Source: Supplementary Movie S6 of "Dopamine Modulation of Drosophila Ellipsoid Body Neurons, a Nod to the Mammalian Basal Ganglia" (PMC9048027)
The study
The authors record calcium activity in vivo in chosen neurons of the ellipsoid body, part of the central complex of the adult Drosophila brain. They apply excitatory drugs with or without dopamine beforehand, and in some flies knock down dopamine receptors.

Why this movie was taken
It is a representative recording for the "E-PG: DA-NIC" condition. Columnar E-PG neurons (R70G12-GAL4) express GFP-aequorin, which emits photons when calcium rises, without excitation light. The fly is a tethered mated female, 4-5 days old, with no receptor knockdown and its brain exposed. Dopamine (100 µM) is added to the bath 10 min before nicotine (100 µM). Single panel; colour shows signal from dark blue (0) through magenta and orange to yellow (above 0.25; units not given). E-PG neurons innervate the ellipsoid body, the paired gall regions and the protocerebral bridge; none is labelled in the frames. No clock or scale bar is printed; playback speed and drug times within the movie are not stated.

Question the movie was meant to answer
How does the calcium signal of E-PG neurons behave, in place and time, when nicotine follows dopamine?

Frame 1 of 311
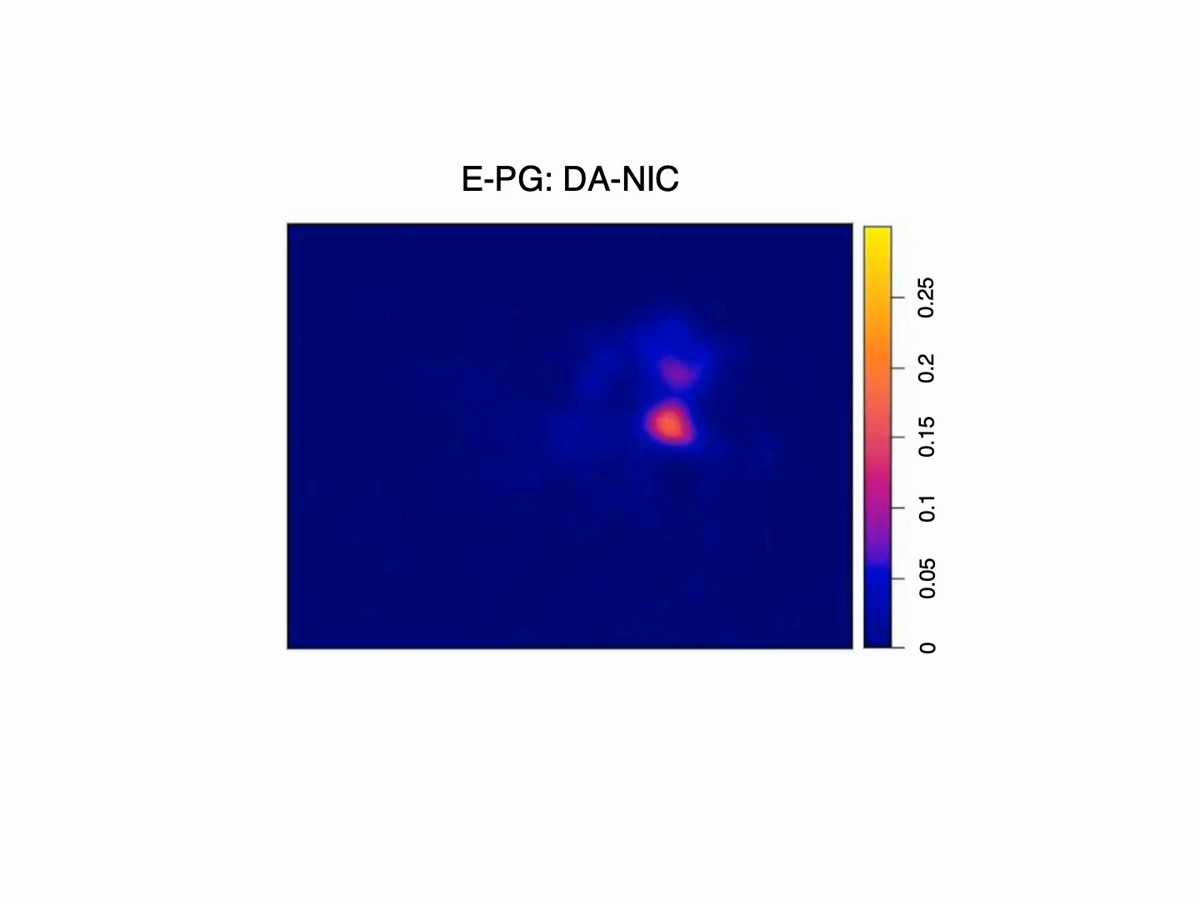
E-PG neurons carry the fly's heading signal: in other work, their dendrites tile the ellipsoid body, a bump of activity there tracks the direction the fly faces, and their axons copy it to the protocerebral bridge and the paired galls. Here the whole E-PG population expresses GFP-aequorin, which emits a photon when calcium binds it and is used up in doing so, so light reports calcium rising in many neurites pooled together rather than in single cells. Nicotine should open nicotinic acetylcholine receptors, depolarising these neurons directly or through cholinergic partners, and calcium would then enter through the receptors and voltage-gated channels. Dopamine, acting through G-protein-coupled receptors, may beforehand have changed how readily they respond; the experiment tests whether it reshapes that response.

Already in this frame, calcium activity is uneven. One compact domain emits strongly, at roughly 0.15 to 0.2, a neighbouring one is weaker, near 0.1 or below, and faint emission surrounds them while the rest of the brain is almost silent. Such confinement suggests activity concentrated in one dense neuropil, perhaps a gall or part of the ellipsoid body, but the frame cannot settle which. Nor can it show whether this is spontaneous activity, an effect of dopamine or the start of the nicotine response.

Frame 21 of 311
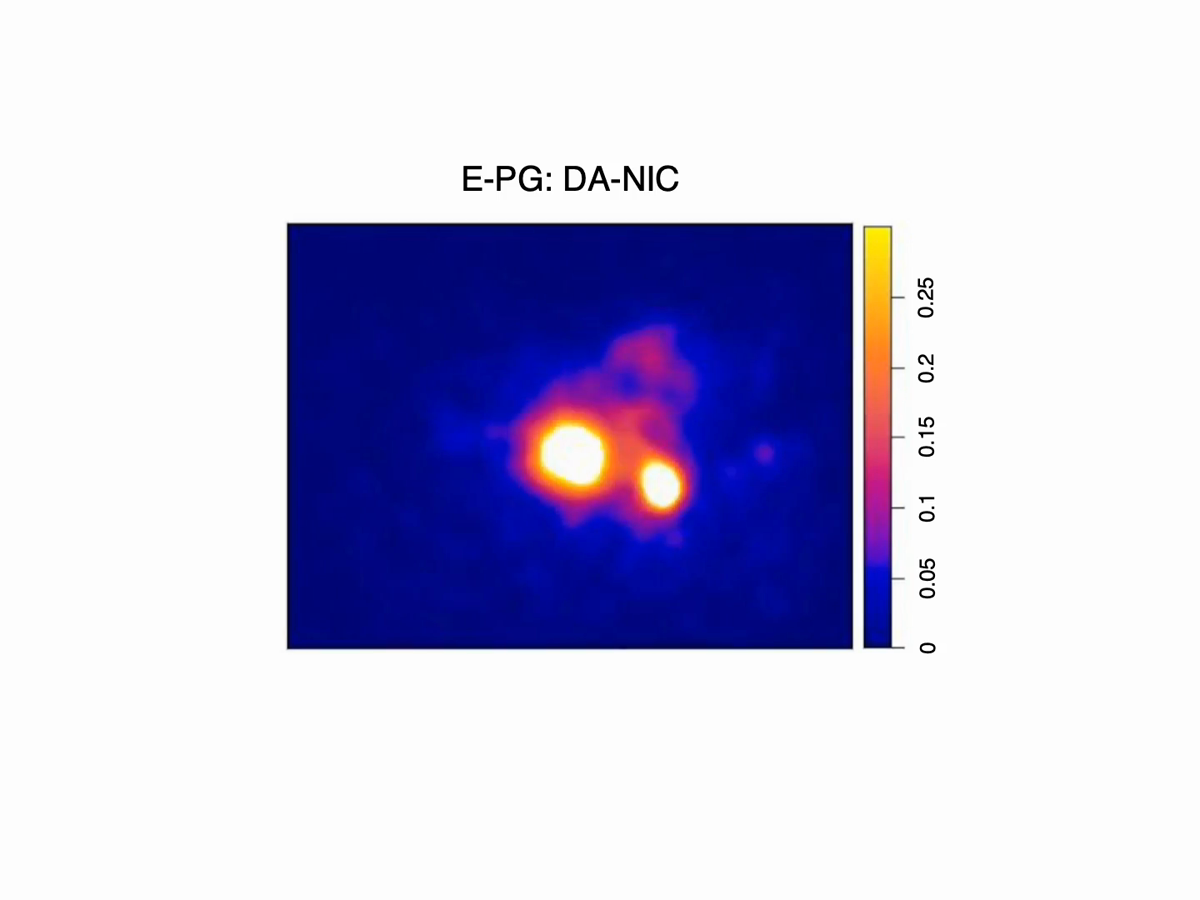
E-PG neurons are being recruited into a much larger calcium response, probably the onset of nicotine excitation, although drug timing is not shown. Each signal map is held for about five frames, so the response advances in steps. The first active domain climbs off scale by frame 6 with emission spreading into adjoining neuropil, then falls to about 0.22 in the next map while a second focus lights up on the opposite side of the active region. That focus and another just beyond the first domain go off scale from frame 16, as the first domain drops to about 0.15 and then, by frame 21, to about 0.1. The domain seen at the start was therefore only the earliest part of the response, and it was already declining before the later foci peaked.

This order argues against a uniform rise. Nicotine may reach compartments at different times, or cholinergic and recurrent circuits may pass excitation between them. Receptor desensitisation, inhibition or used-up aequorin could explain the first domain's fall. Aequorin light rises steeply with calcium, so the foci probably exaggerate calcium differences. They might be paired galls or ellipsoid-body sectors; anatomy is unresolved, and dopamine's contribution needs a nicotine-only comparison.

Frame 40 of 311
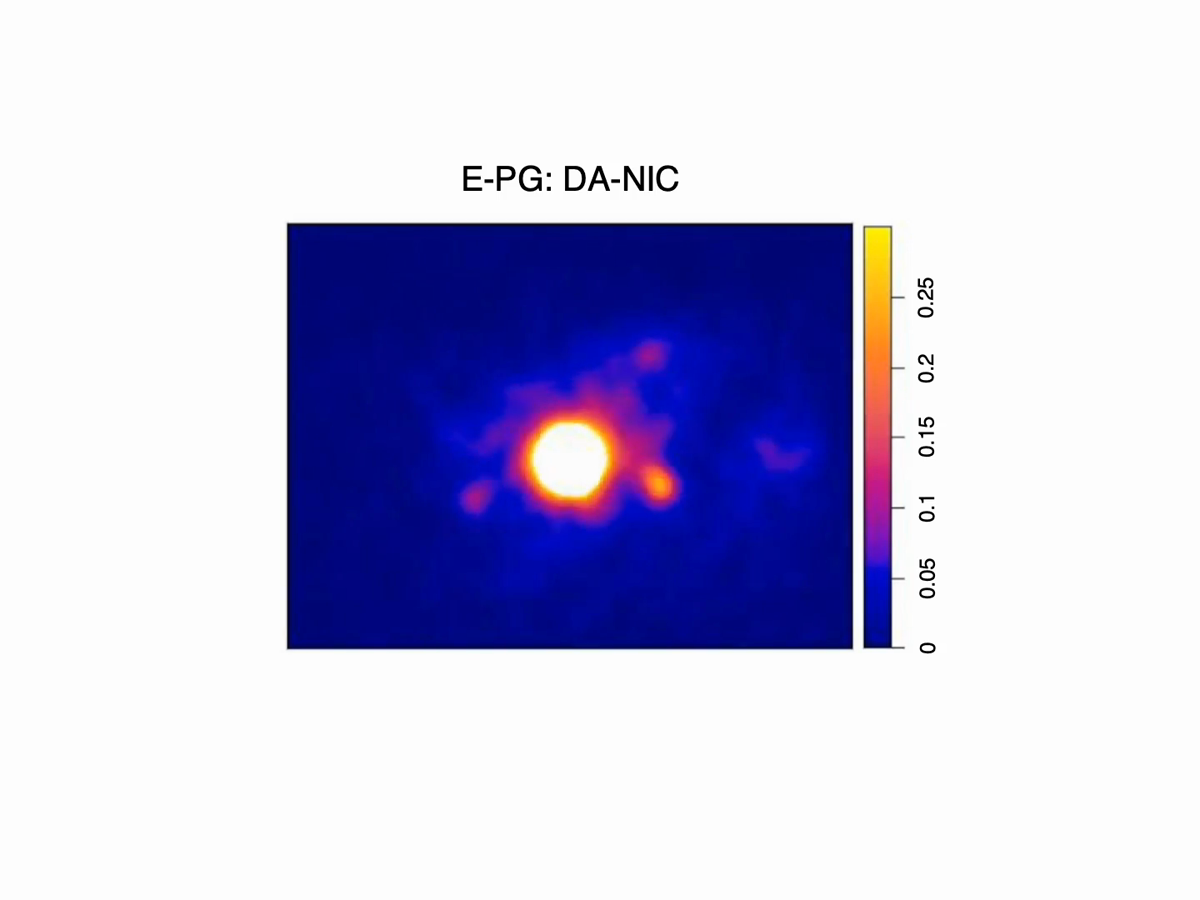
E-PG calcium is now concentrating in one compartment while activity elsewhere subsides. The large focus expands into a round, off-scale domain, then holds its size, whereas the small focus falls from above 0.25 to about 0.2 and the surrounding neuropil dims and retreats. A weak new focus, near 0.1, lights up on the opposite flank, about as far from the large domain as the small one.

This near-symmetry suggests the large domain is the ellipsoid body and the flanking foci are the galls, so my earlier reading of the two bright foci as a gall pair now looks less likely.

If so, dendritic calcium persists while calcium in one gall's axon terminals declines, even though the same neurons span both. Sustained nicotinic drive in the ellipsoid body, with terminal inhibition or faster calcium clearance, could explain this; so could local aequorin depletion. The unequal galls probably reflect uneven recruitment or drug access. Saturation hides whether the central calcium is still rising.

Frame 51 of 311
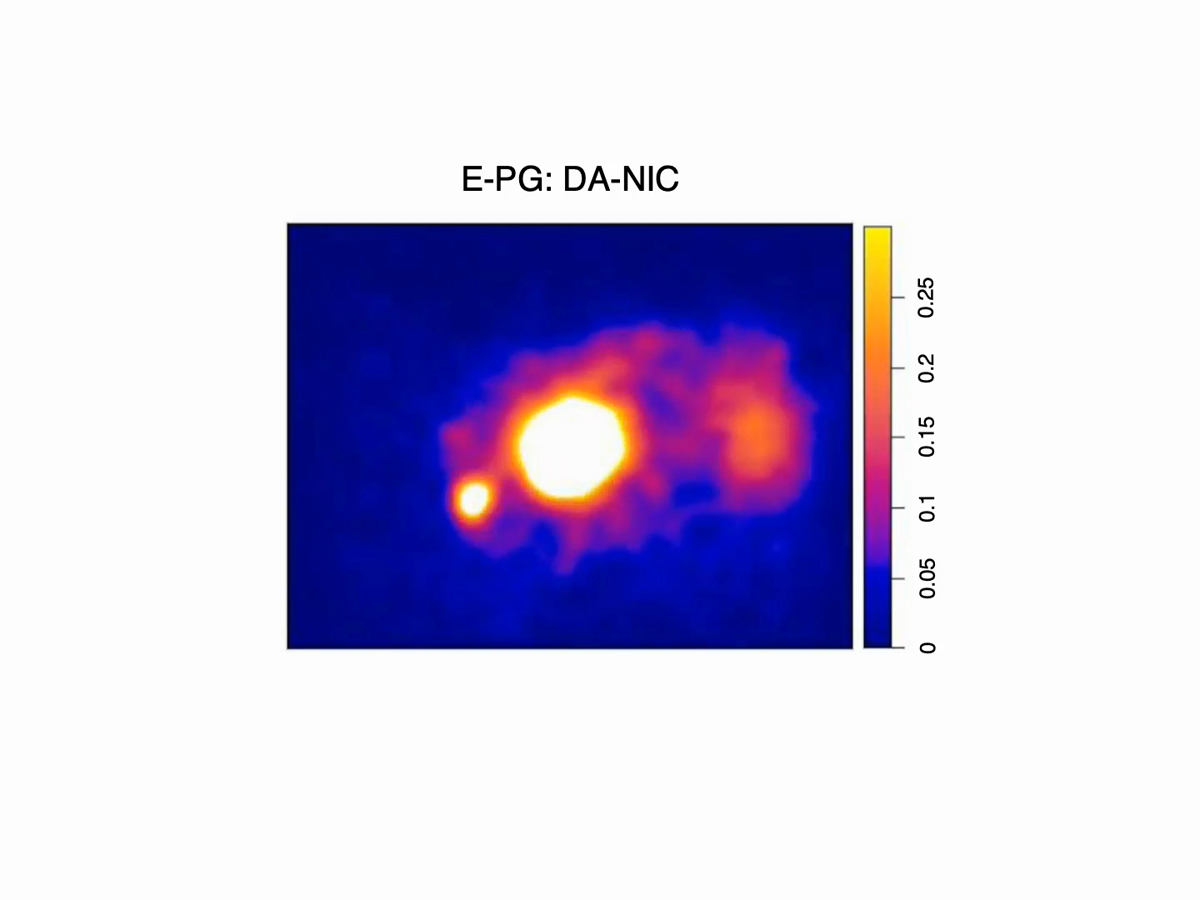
E-PG neurons enter a second, wider phase of recruitment, so the narrowing I described at frame 40 was only a lull. The small focus that led earlier fades to about 0.1, while its counterpart across the central domain climbs from about 0.1 to off scale. If these are the galls, activity has switched sides, which suggests that left and right E-PG subsets are excited out of step, or that aequorin ran down in the first gall.

Farther out, faint paired spots near 0.1 give way to a broad domain reaching about 0.2, joined to the enlarging centre by weaker signal. Because it began as separate spots, this domain is not just light scattered from the bright core. It may be part of the protocerebral bridge or clustered cell bodies, and its one-sidedness makes my symmetric anatomy less secure. Recurrent excitation through bridge–ellipsoid body partners, or slow nicotine penetration, could explain the delayed recruitment. Dopamine's role remains untested here.

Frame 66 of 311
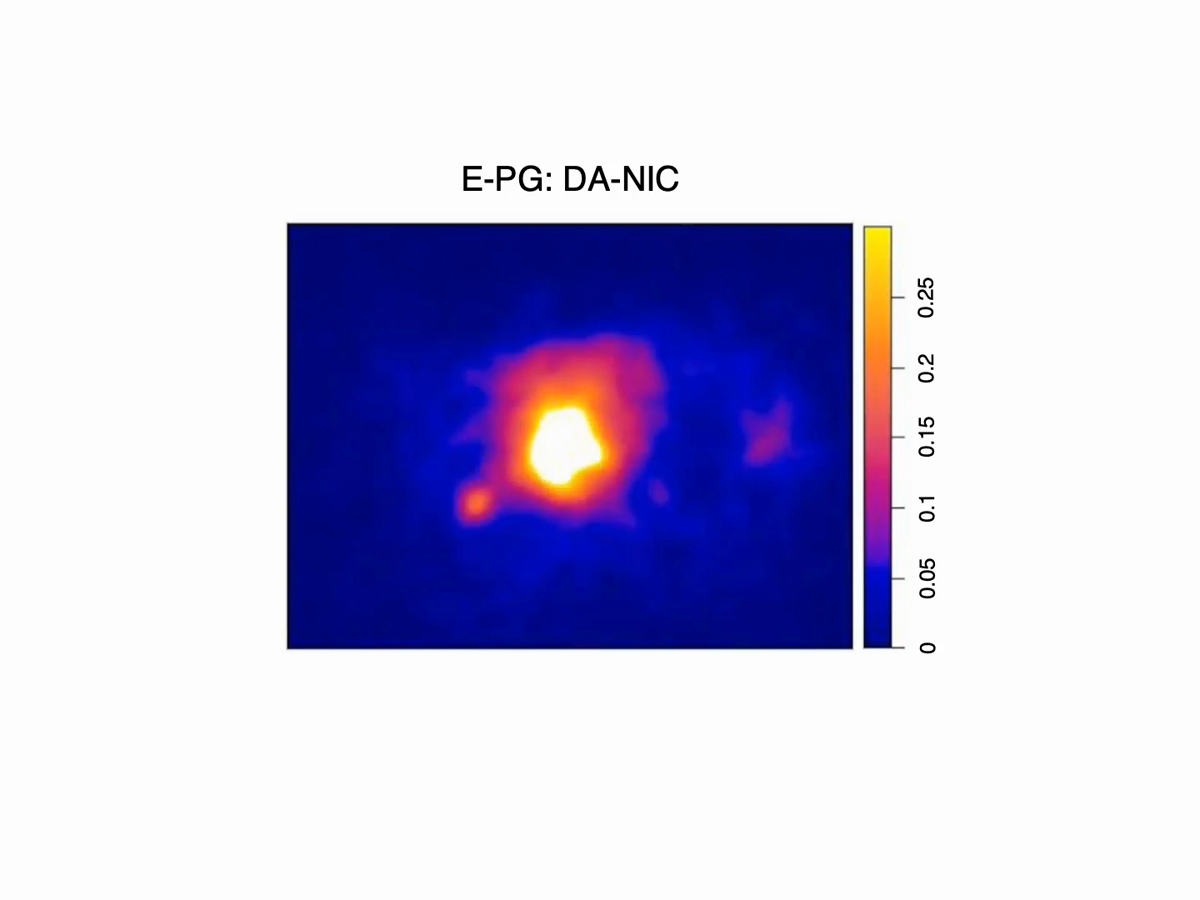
E-PG neurons are now coming down from the wide recruitment, and the compartments let go in sequence. The outer domain fades first, from about 0.2 to about 0.1, thinning from a hollow patch to an arc and then a small remnant. The small side focus, a possible gall, drops next, from off scale to about 0.15–0.2. The central domain keeps its size longest, then its off-scale core shrinks and becomes irregular, so net emission is finally falling there too.

Nicotinic receptors probably desensitise, and pumps and exchangers clear calcium as recurrent excitation weakens. Aequorin depletion may add to the central fall, but explains the outer domain less well, since it emitted weakly and only briefly, unless it holds little reporter. The outer domain's hollow, arched form fits neuropil better than the cell-body cluster I offered at frame 51. It could be the bridge or even part of the ellipsoid-body ring, so calling the centre the ellipsoid body remains a guess.

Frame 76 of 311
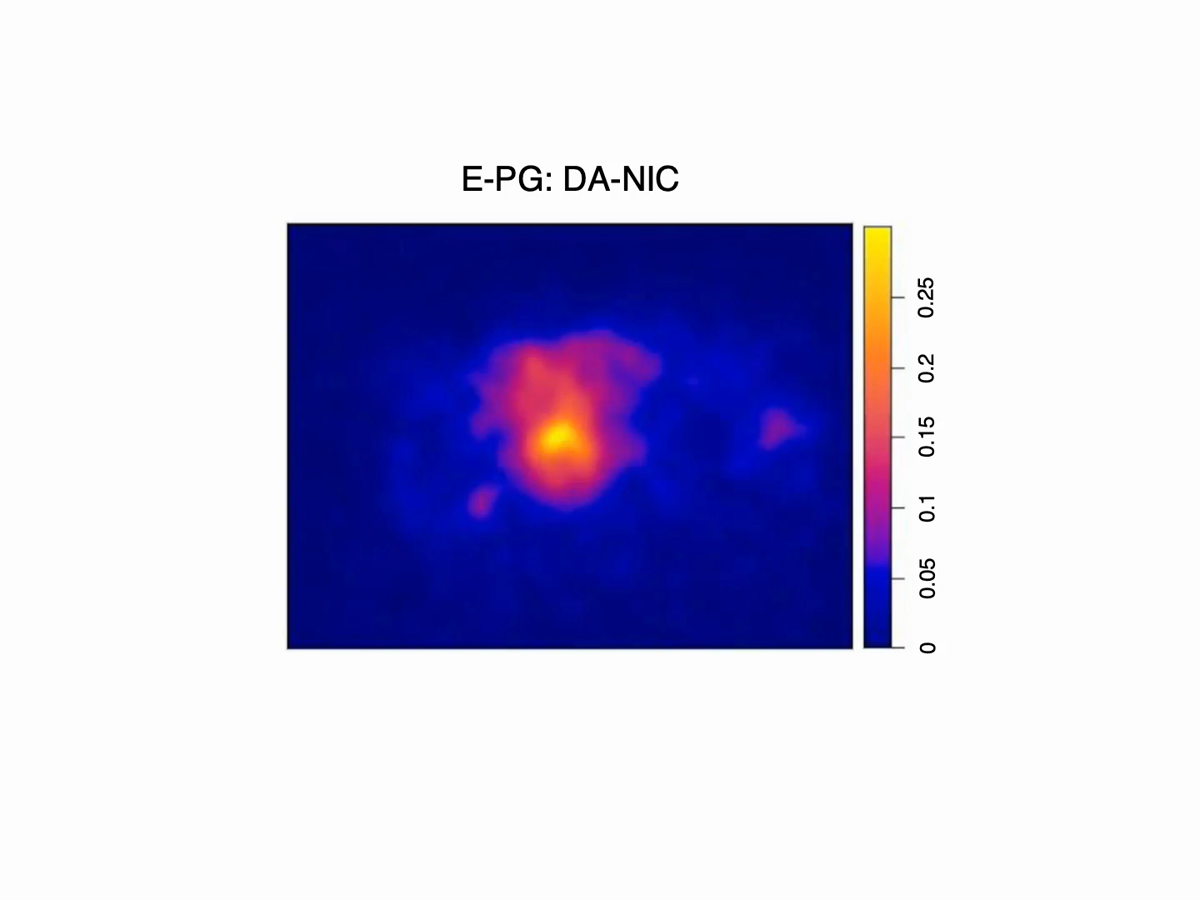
E-PG calcium emission is now falling steeply in both the core and the possible gall beside it. The core, well off scale at frame 66, shrinks to a small spot and then just re-enters the scale at about 0.29, while the possible gall drops from about 0.18 to about 0.09, losing roughly half its signal in two signal maps. Because the core began off scale, whether it falls faster in proportion cannot be told. The outer remnant changes shape but eases only from about 0.09 to about 0.08, so that compartment has settled into weak residual activity rather than shutting off first, as my last note implied.

As the core fades, a broader lobe beside it still emits at about 0.15. Its uneven shape suggests active neurites of its own, not only light scattered from the core. Nicotinic receptor desensitisation and calcium extrusion probably drive the decline. Because aequorin light rises steeply with calcium, a modest fall could look this abrupt, and reporter depletion would also hit the brightest core hardest. With saturation gone, no ring is visible, so the core's identity as ellipsoid body remains unproven.

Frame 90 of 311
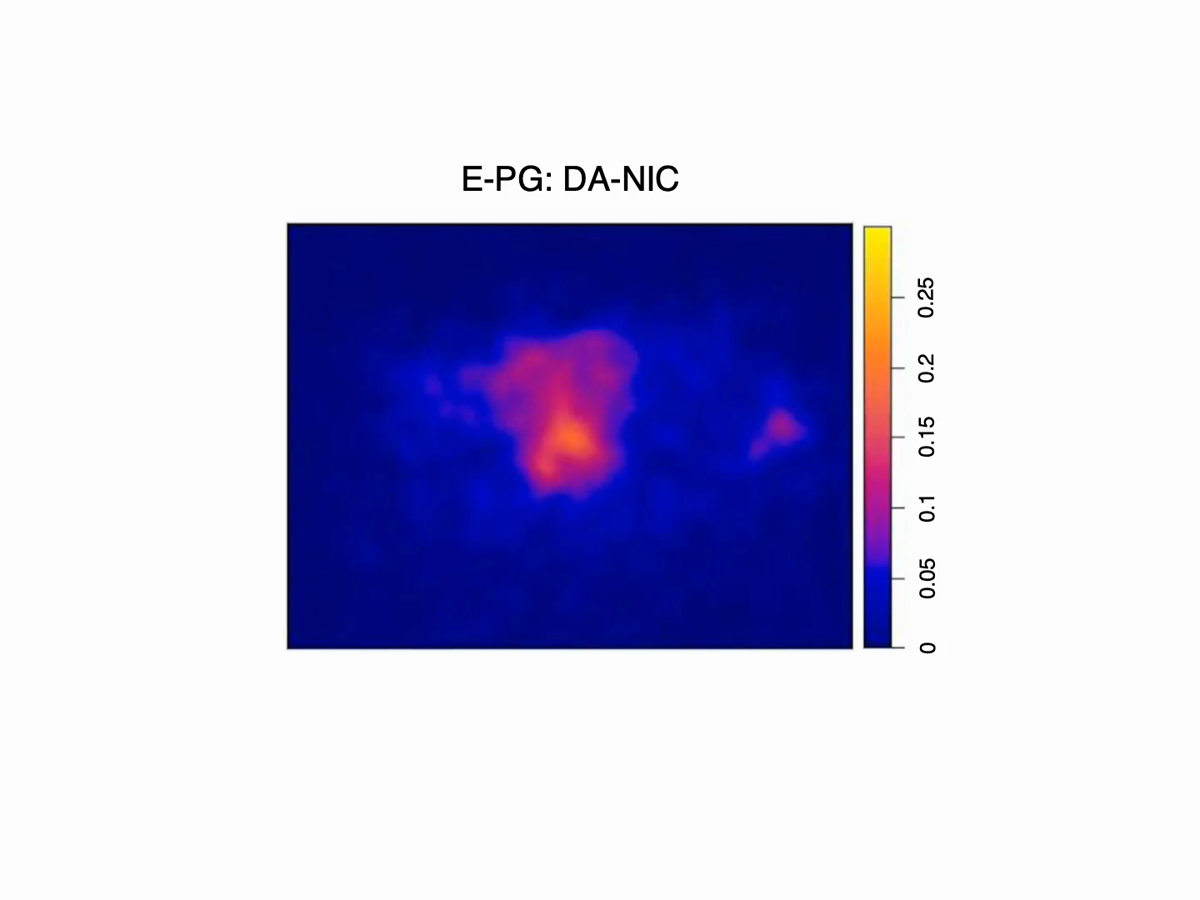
E-PG neurons keep sliding down from their peak, but the decline is slowing. The central core falls from about 0.29 to about 0.22 in one step and then to about 0.19, while the broader lobe beside it eases from about 0.15 to about 0.11. The possible gall next to the core sinks into the background. The gap between core and lobe is therefore narrowing, as expected if calcium extrusion is catching up with a weakening, partly desensitised nicotinic drive. Continued emission probably means some calcium entry persists and aequorin is not exhausted there.

The outer spot nearly vanishes, to about 0.06, then returns to about 0.09 while the centre keeps falling. That could be a small, independent calcium rise, but at so few photons one signal map cannot exclude counting noise.

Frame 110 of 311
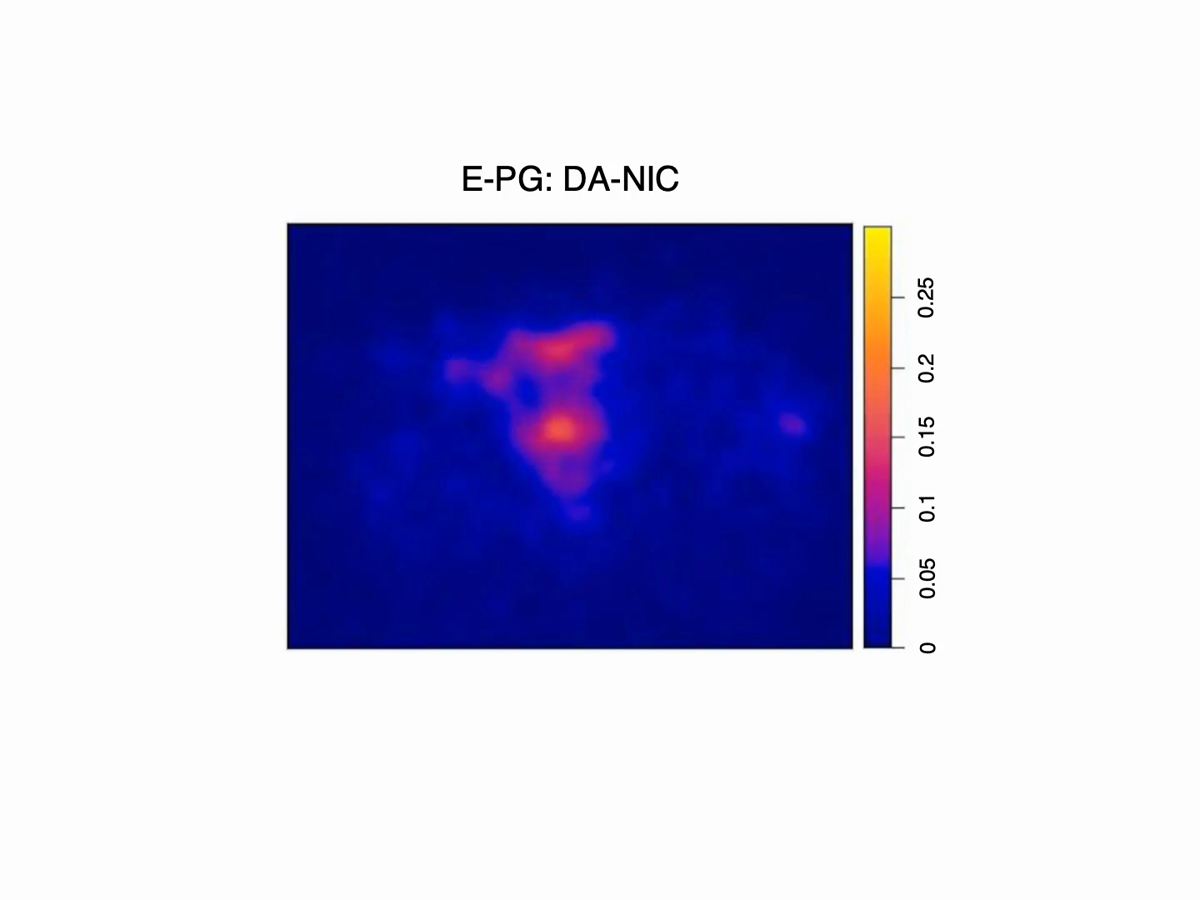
E-PG calcium is no longer simply decaying: the broad lobe beside the core splits into parts that behave differently. Its far edge sharpens into a band that rises modestly, from about 0.11 to about 0.13, while the neuropil between band and core thins to about 0.08 and a small near-silent gap opens within it. The core contracts and eases from about 0.19 to about 0.17. The convergence of core and lobe therefore hides local differences, with renewed calcium entry probably supporting the band while extrusion prevails around it. The band cannot have exhausted its aequorin, although its rise rests mainly on the latest signal map.

Two anatomies fit. Core and band could be opposite arcs of the ellipsoid body around its central hole, or the band could be the bar-shaped protocerebral bridge, with the core as the ellipsoid body. The gap is off-centre, so it does not decide between them. The outer spot stays near 0.09 for two more signal maps before fading to about 0.06. Lasting that long in one place, its return at frame 90 was probably a real, brief calcium rise rather than counting noise.

